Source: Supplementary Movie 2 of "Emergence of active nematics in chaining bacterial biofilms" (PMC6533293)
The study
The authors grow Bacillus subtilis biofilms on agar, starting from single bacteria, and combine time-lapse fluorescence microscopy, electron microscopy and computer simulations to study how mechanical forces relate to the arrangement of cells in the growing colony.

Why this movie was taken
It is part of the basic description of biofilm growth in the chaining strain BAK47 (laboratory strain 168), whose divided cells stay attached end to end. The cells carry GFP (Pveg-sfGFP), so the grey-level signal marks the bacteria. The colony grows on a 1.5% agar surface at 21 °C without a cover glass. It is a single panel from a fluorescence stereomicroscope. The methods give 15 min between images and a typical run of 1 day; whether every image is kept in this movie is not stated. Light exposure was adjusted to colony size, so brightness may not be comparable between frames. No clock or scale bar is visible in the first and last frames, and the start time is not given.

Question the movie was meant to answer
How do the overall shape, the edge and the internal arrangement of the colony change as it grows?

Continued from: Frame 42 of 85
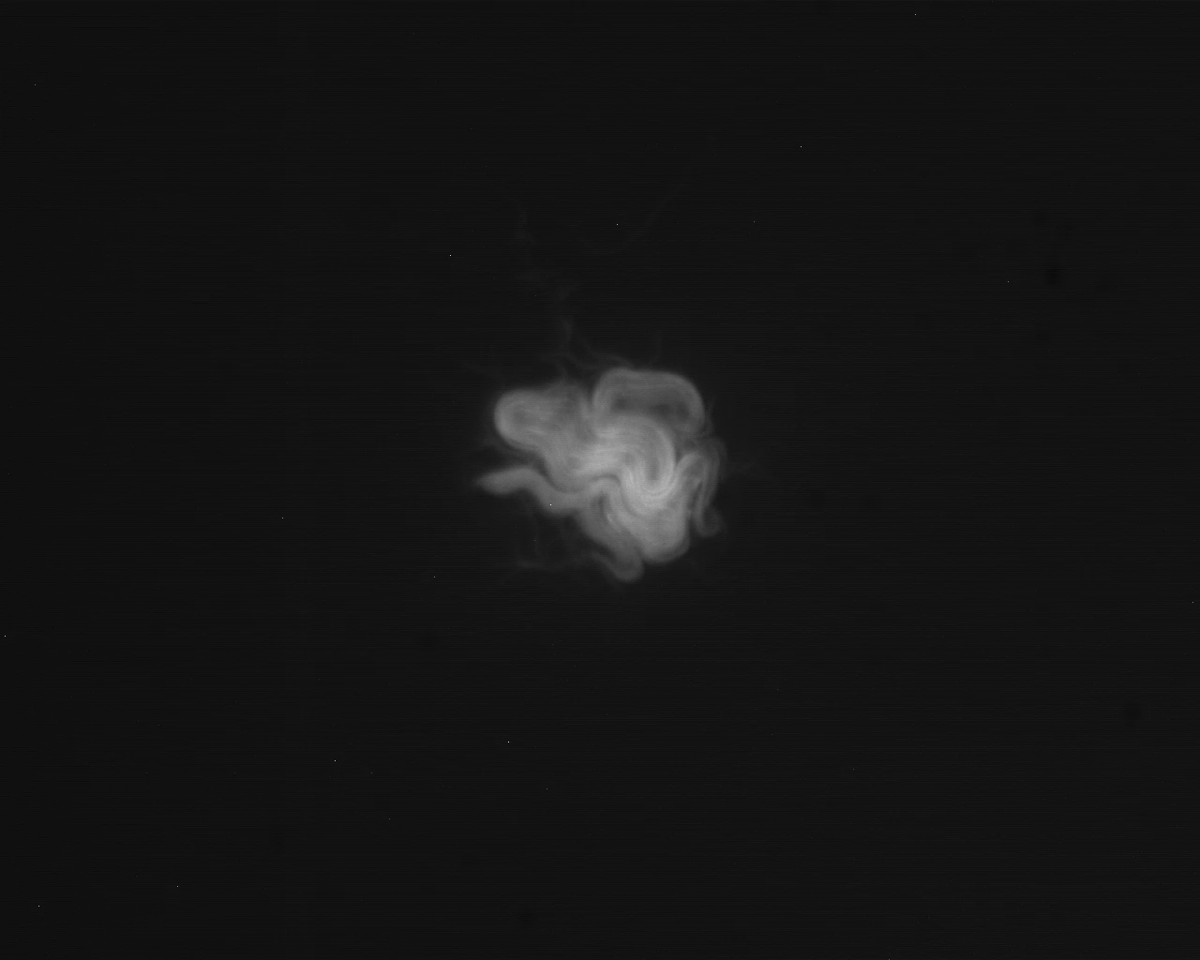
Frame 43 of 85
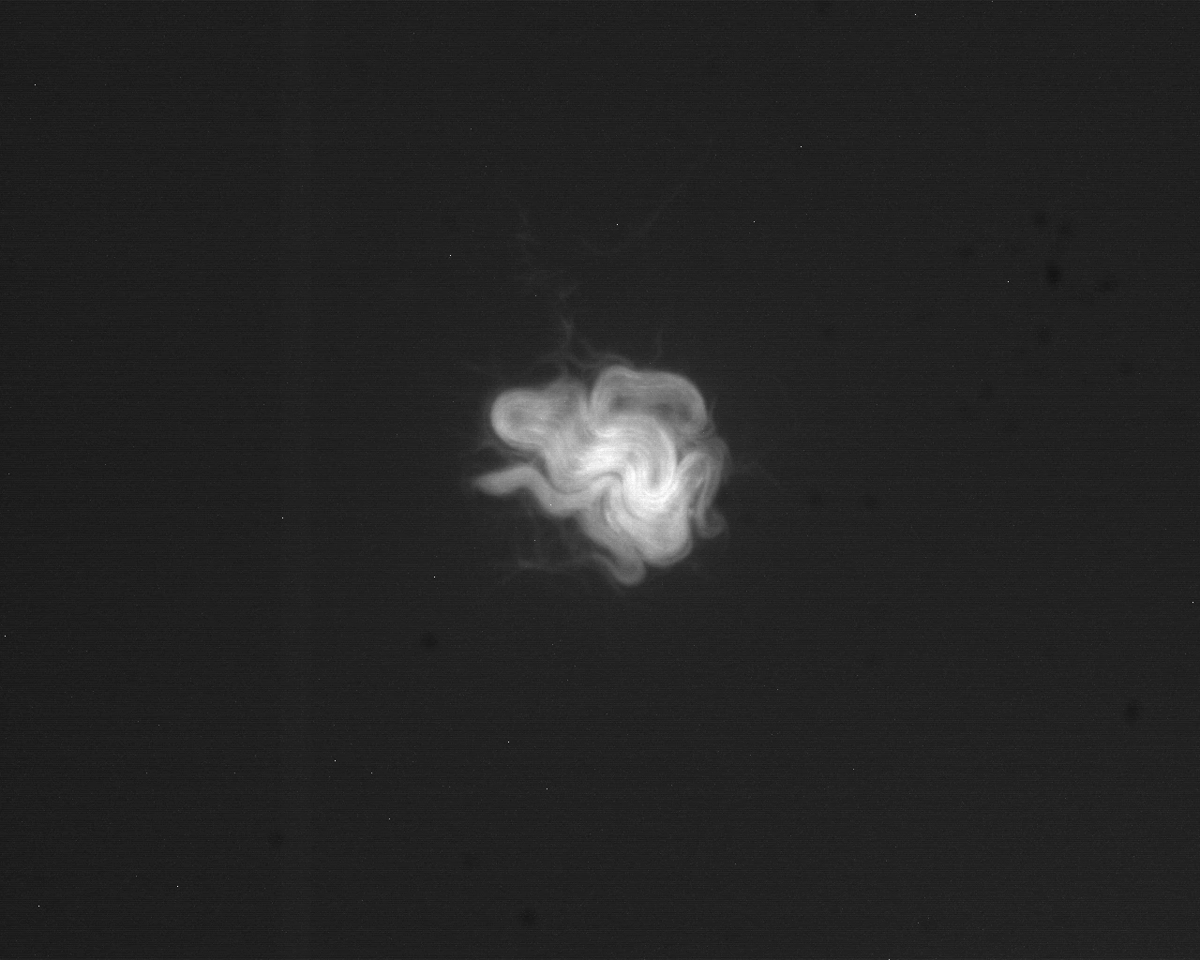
The colony keeps expanding by small steps on all sides, though more slowly than in the last interval, as expected if chains elongate throughout it. The broad lobe, the tapered bundle, the lowest loop and the narrow hairpin each move outward a little, widening the colony by roughly 2%, while the S-shaped bend keeps its form. Growth is therefore pushing the existing folds apart without rearranging them. The brighter exposure makes the dim margin look a little wider than it is, so outline alone would hide the slower step.

The arched finger is where shape changes most. Its shoulder beside the broad lobe rises slightly, leaving a shallow dip in what was a nearly flat top. Elongating chains held at both ends of the arch would be compressed along it, so the dip may be the start of another buckle, but it is small enough to need confirmation.

Fine streaks inside the bundles show chains running side by side around each bend. The brighter core is not evidence of thickening, because the background brightened too.

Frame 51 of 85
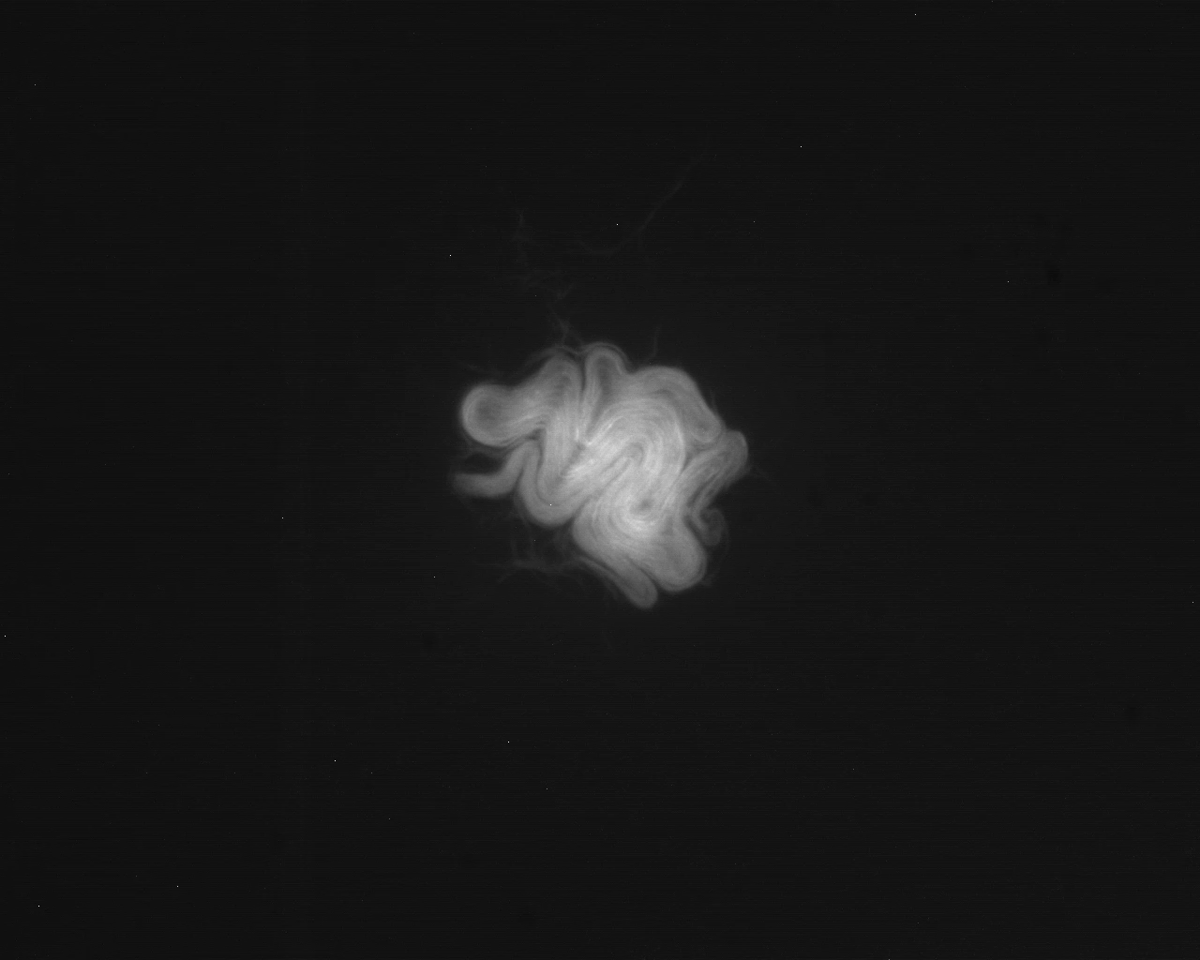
The colony's bundles now buckle again along their own length, which confirms that the dip in the arch was the start of a fold. The dip deepens steadily into a notch; the shoulder beside the broad lobe rises into a narrow upright loop, while the opposite shoulder barely advances. Compression along the arch, with uneven restraint from agar and neighbours, could produce this. The pocket beneath closes as inner bundles bulge into it.

The same happens next door: the broad lobe's neck humps up against the new loop, leaving a tight cleft, and the tapered bundle's gentle wave sharpens into a deep zigzag while its tip advances only modestly. The S-bend does not keep its form, as it did over the last few frames; its arms lengthen into nested diagonal folds. The lowest loop pushes outward, and the narrow hairpin kinks outward below the arch.

The colony widens by roughly 15% over eight frames, less than 2% per frame and slower than before frame 42. Its inner and outer parts slow together, so growth itself may have dipped, for example with a change of conditions when the exposure was reset; stronger drag is less able to explain a slower centre. The fine streaks still follow each bend, so chains probably stay aligned as they buckle together.

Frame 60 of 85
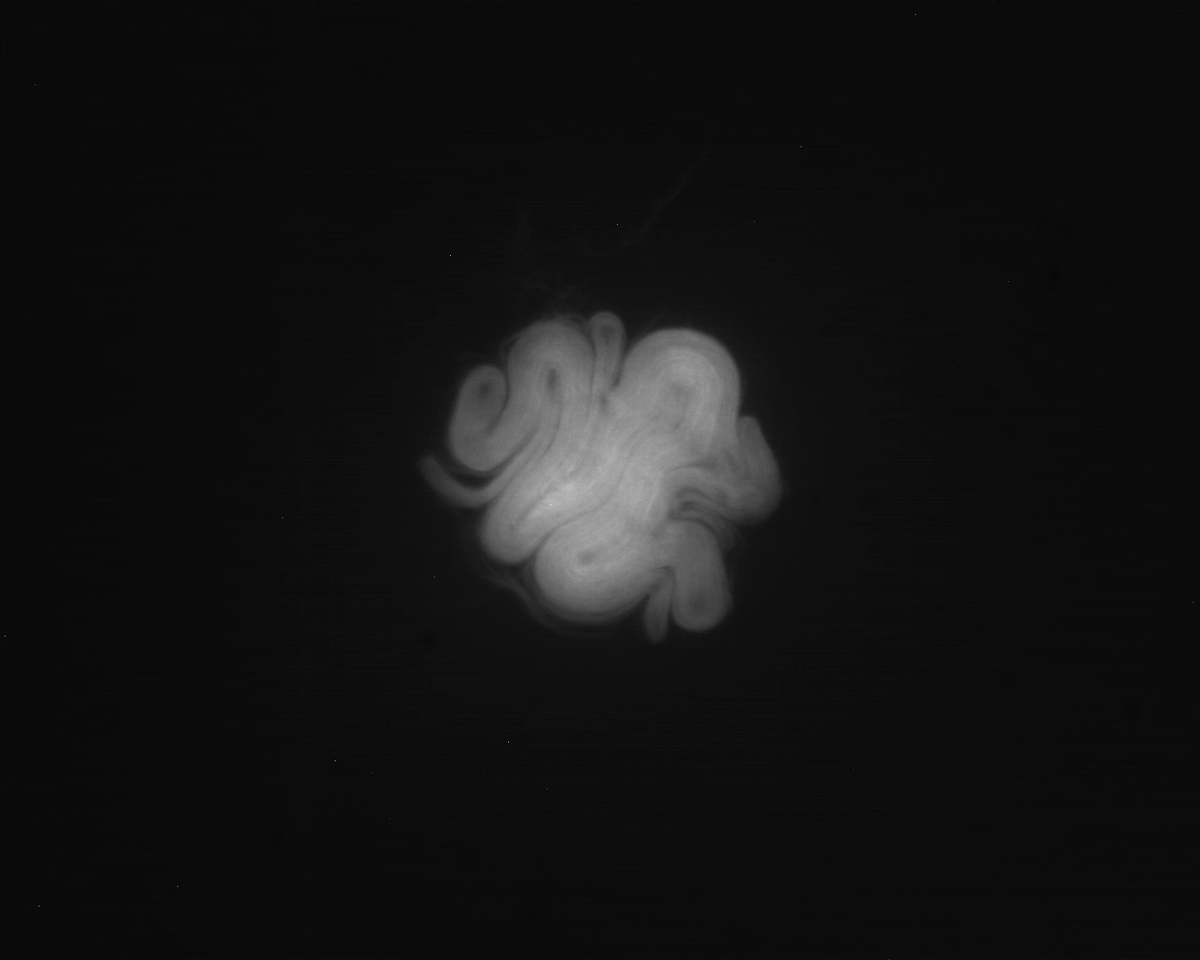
The colony now enlarges mainly by swelling its folds into rounded lobes that press against one another. It widens by roughly a fifth, and the folds progress steadily rather than snapping. The shoulder of the arch that had barely advanced balloons into the largest upper lobe, so its restraint was evidently not permanent. The upright loop beside it is pinched to a thin-necked stalk, probably squeezed as both neighbours grow. On the hairpin side, the outward kink swells into a broad lobe while the hairpin's curled end is tucked into a stack of tight folds beneath it.

The broad lobe's neck arches higher around a slit while its rounded end curls back into a hook, as expected if chains elongate behind a front slowed by agar drag. The tapered bundle's zigzag is pressed into a long, shallow curve. Beneath, a new lobe bows over ground held by loose strands, while the lowest loop, now a slender finger, splays apart from the rounded lobe beside it.

In the interior, the S-bend opens into longer diagonal bundles. Dark seams still separate the folds, so growth packs them without erasing their alignment. The fainter streaks in the core could mean chains piling up in layers, but softer focus would look similar.

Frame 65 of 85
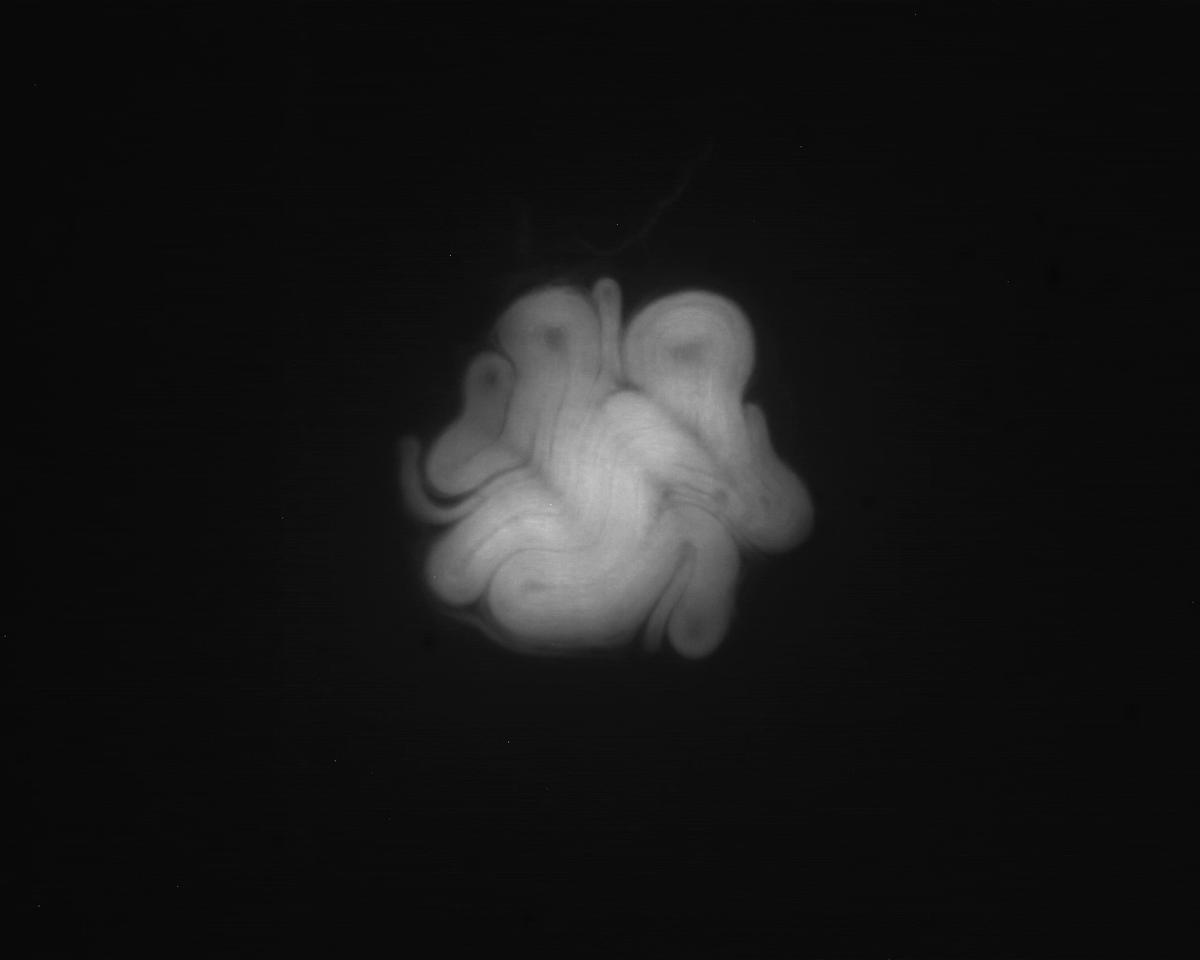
The colony's core now buckles as a whole. Bundles that ran as long, nearly straight diagonals bow steadily into a broad S, with a hump wedging under the bases of the upright stalk and the largest upper lobe. Interior chains hemmed in by lobes probably build up compression until many aligned chains bend together. Fine streaks following the S show that order persists, so their earlier faintness was at least partly focus. A sharp dark seam now bounds the hump, and the core outshines the lobes within this frame, which suggests thicker packing or overlap with the lobe's base, though height is not measured.

The colony also widens by roughly 14%. Both upper lobes lengthen and narrow at the neck, while the stalk between them thins further. The hooked lobe is pressed against its neighbour, closing its slit, and the tapered bundle's free tip swings up around it. Below, the bowed lobe spreads sideways and flattens along its edge, perhaps restrained by the strands beneath it.

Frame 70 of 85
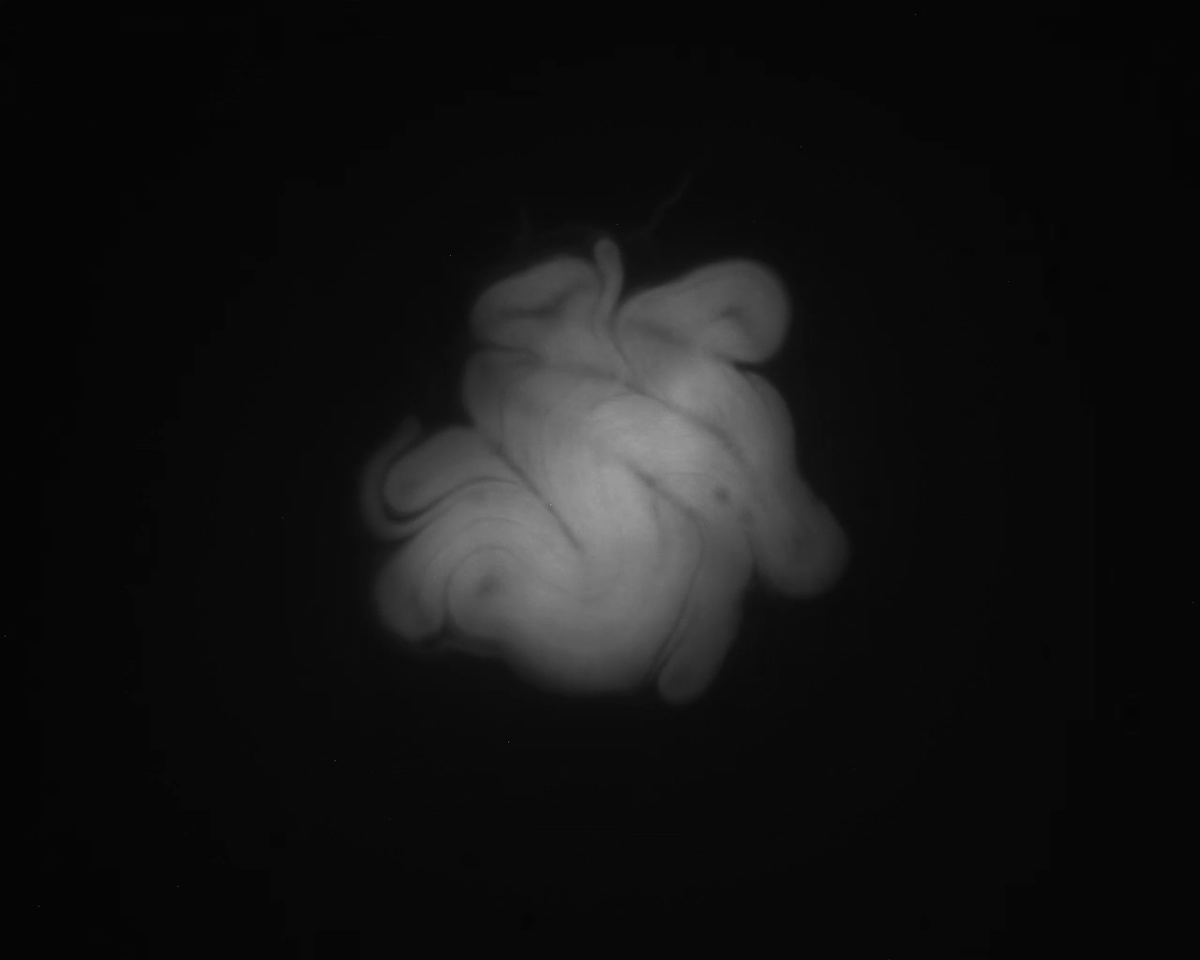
The colony's lobes now buckle sideways at their necks, because elongating chains press outward from the core against heads probably slowed by agar drag. The largest upper lobe leans over progressively until its head hooks outward, while the lobe across the stalk flattens and folds. The stalk only lengthens and bends. A diffuse dark band spreads across both lobes' bases, above the core's hump. This may be a crease or chains riding over one another, but the image cannot measure height.

Elsewhere, folds pack together. The older hooked lobe's end is drawn into its neighbour's flank, and below it the seam between bundles deepens toward the core. The rounded lobe at the colony's lower end closes against the bowed lobe, hiding the slender finger between them. The bowed lobe curls inside and its flattened edge bulges outward, so any restraint was temporary.

The colony widens by nearly a fifth, but unevenly: the inner half now stretches by only about 2% per frame, against nearly 3% for the colony as a whole. Chains there may be growing more slowly, or folding and piling up instead of spreading. Streaks still follow the broad central bend, so crowding has not erased its alignment.

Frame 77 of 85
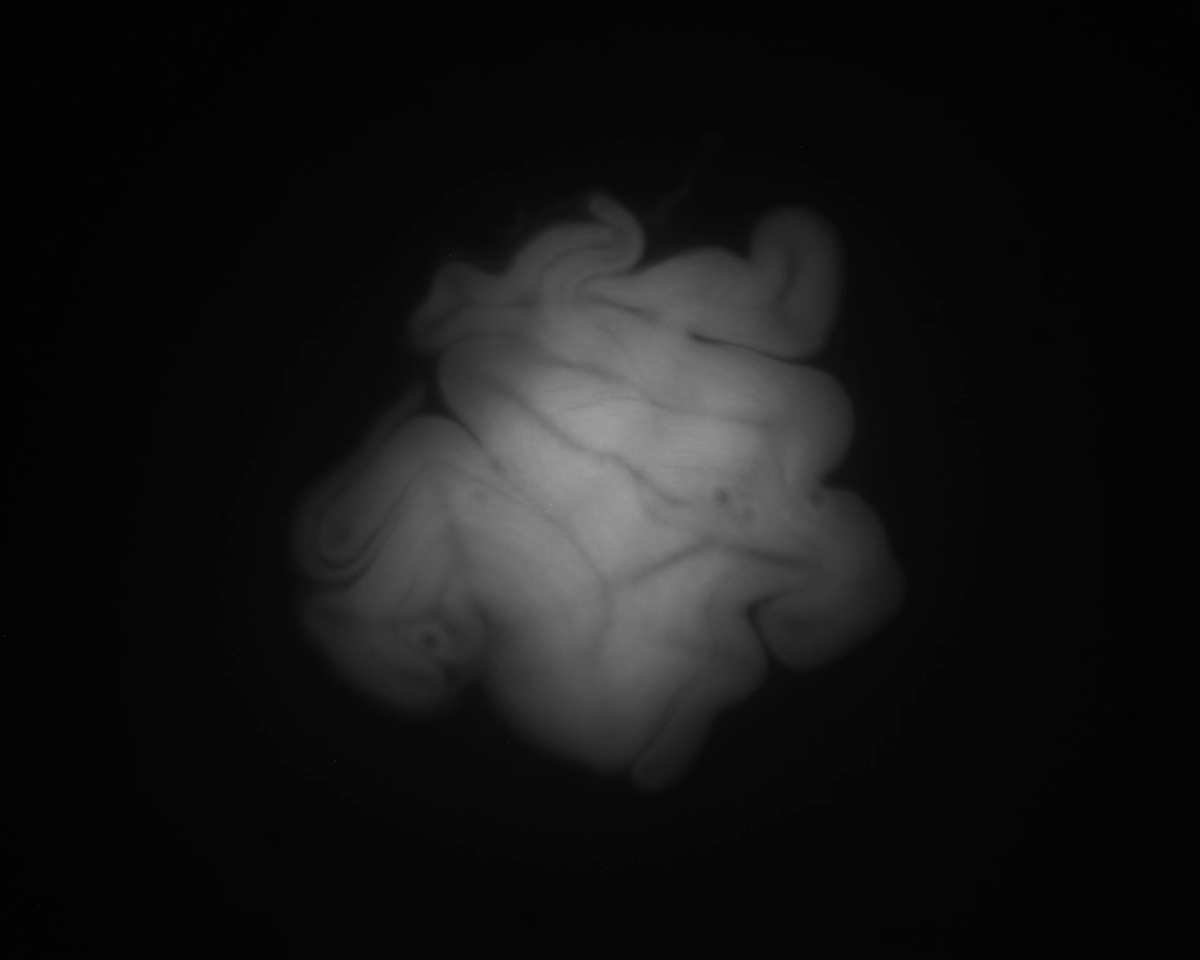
The colony's core now kinks: elongating chains hemmed in by the lobes no longer fit in one smooth curve. A dark crease emerges across the broad central bend and sharpens, meeting the older seam at a branched junction. Chains on either side probably bend sharply or ride over one another there. Streaks remain parallel within each sector, so alignment is becoming split into domains; such junctions are plausible sites of topological defects, where neighbouring chain directions cannot match, and of upward buckling.

The colony widens by about a quarter, and its flanks keep folding. The lobe that grew from the hairpin's kink swells between deepening clefts, the upright stalk collapses into an S, and the largest upper lobe's head swings up as its neck bulges. The bowed lobe's curled end and the bundle beside it close over the notch between them.

Small round dark spots within these folds stay fixed while bundles shift past them. They already lay over bare agar in the first frames and did not follow the colony when the view shifted slightly, so they are optical blemishes, not gaps or pinned sites.

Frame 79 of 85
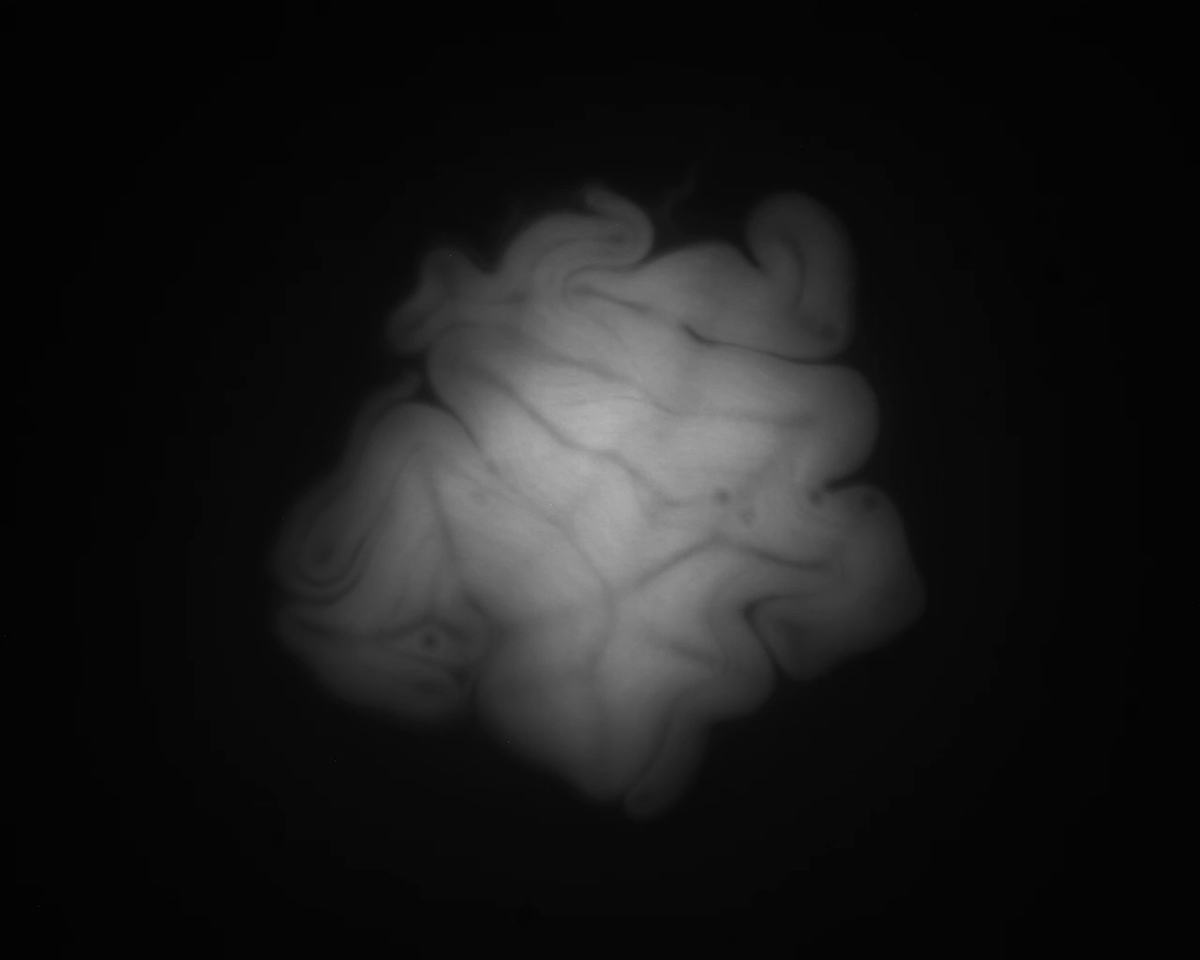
The colony keeps expanding on every side, because chains elongate throughout it rather than only at the rim. It widens by roughly 6% over two frames, in two similar steps. Bundles in its inner half also move apart, so much of the biomass still grows, but they stretch by only about 1.5–2% per frame, while the outer folds stretch by about 2.5%. The packed centre may be growing more slowly as nutrients run down, or adding length by folding and piling up; this view cannot separate the two.

The central crease and its branched junction persist with little change in form, so they are lasting domain boundaries, probably sustained by the compression that made them. A second, fainter crease strengthens in the sector beneath, and a radial seam sharpens inside the flank with the nested loops. Chains are therefore probably folding into smaller domains, although the brighter exposure helps reveal these lines.

At the margin, lobes lengthen outward and the collapsed stalk's S tightens. On the hairpin side, neighbouring lobes bulge together over their cleft, narrowing its mouth.

